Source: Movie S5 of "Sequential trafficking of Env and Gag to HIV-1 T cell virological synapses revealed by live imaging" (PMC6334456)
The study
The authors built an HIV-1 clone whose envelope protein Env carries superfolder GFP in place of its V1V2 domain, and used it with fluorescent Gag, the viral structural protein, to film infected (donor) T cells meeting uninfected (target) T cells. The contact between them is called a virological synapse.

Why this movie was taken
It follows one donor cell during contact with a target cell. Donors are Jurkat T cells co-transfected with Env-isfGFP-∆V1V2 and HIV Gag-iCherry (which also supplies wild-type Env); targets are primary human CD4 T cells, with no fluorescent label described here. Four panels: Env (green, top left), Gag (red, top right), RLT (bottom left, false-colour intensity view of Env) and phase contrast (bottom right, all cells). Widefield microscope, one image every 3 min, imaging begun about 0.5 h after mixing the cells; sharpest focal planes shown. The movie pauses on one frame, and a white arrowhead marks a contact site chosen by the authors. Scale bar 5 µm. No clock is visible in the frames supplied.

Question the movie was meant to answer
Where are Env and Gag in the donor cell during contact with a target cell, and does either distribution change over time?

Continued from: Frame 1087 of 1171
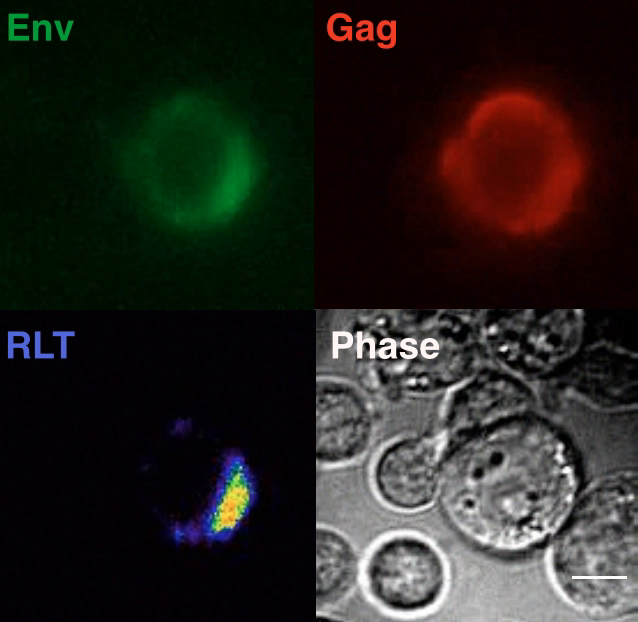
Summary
The donor Jurkat T cell makes both viral proteins but handles them differently. Env, a membrane glycoprotein, sits mostly in one store among dark granules beside the probable nucleus, likely Golgi or recycling membranes. Gag, made in the cytosol, fills the periphery, where other work places virus assembly.

At 0-3 min a weaker Env band ran from the store to the edge facing the probable target, without a clear Gag patch. At 6 min a small Gag streak stood about 40% above the neighbouring rim there, beside the band's tip, although Env itself had not risen. At 9 min the Gag spot was still in place but fainter, and by 12 min, when the target was flush against the donor, it had gone. From 18 to 36 min the store mostly faced away from the target, turning with the granules, while the cells stayed close through shifts of several micrometres. At 36 min a Gag bulge and a faint Env speck lay at the contact. Total Env and Gag signals both fell by about half over the movie, so bleaching probably contributed alongside focus changes.

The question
Partly answered. Env stayed mainly in one store away from the target, while Gag stayed peripheral, often brightest beside another round cell (frames 1, 73, 823, 1087). Both distributions changed, but much of this reflects the donor turning and reshaping. At the contact the changes were small and brief: an Env band already present at 0-3 min (frame 73), a Gag patch beside it at 6 min (frame 112) that was fading at 9 min (frame 661) and absent at 12 min (frame 700), and neither protein concentrated there at 21 min (frame 823). Frame 658 is labelled 9 min but still shows the 6 min image. The movie shows no lasting bulk recruitment. It cannot exclude modest Env and Gag delivery, because widefield blur, focus shifts and an unlabelled target hide small surface pools.

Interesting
1. Env may be at the contact before Gag: the band touched the marked edge at 0-3 min, and the Gag patch appeared at 6 min and lasted at least to 9 min without a rise in Env. Another movie of this study was taken to show Env puncta at a contact before Gag gathers. Env might help choose the assembly site. Confidence is low here, since the band may be blur from the store and a membrane fold could mimic the patch. Fast confocal imaging of many contacts, with a membrane dye and Env that cannot bind CD4, would test it.

2. The Env store and granules turn together and face away from the target. The donor's secretory apparatus may not need to reorient for contact to persist. In other work the microtubule-organising centre faced the target in about 60% of virological synapses but only 24% of contacts without one (PMC3164651), so this contact may simply not have matured. Yet in other donors of this study Env or Gag gathers at a contact while the main Env store stays elsewhere. I am fairly sure of the shared turning, but not of the compartment's identity. Centrosome, Golgi and Rab11 markers would identify it; blocking microtubules would test its role.

3. Gag repeatedly brightens beside the other round cell, where Env is sparse (frames 112, 823, 1087), about 30-60% above the rest of the rim from 6 to 36 min. It could mark a uropod, a second contact or overlapping cytoplasm. The enrichment is clear, its cause unknown. Confocal sections with uropod markers (PSGL-1, CD43) and dyed targets would separate these.

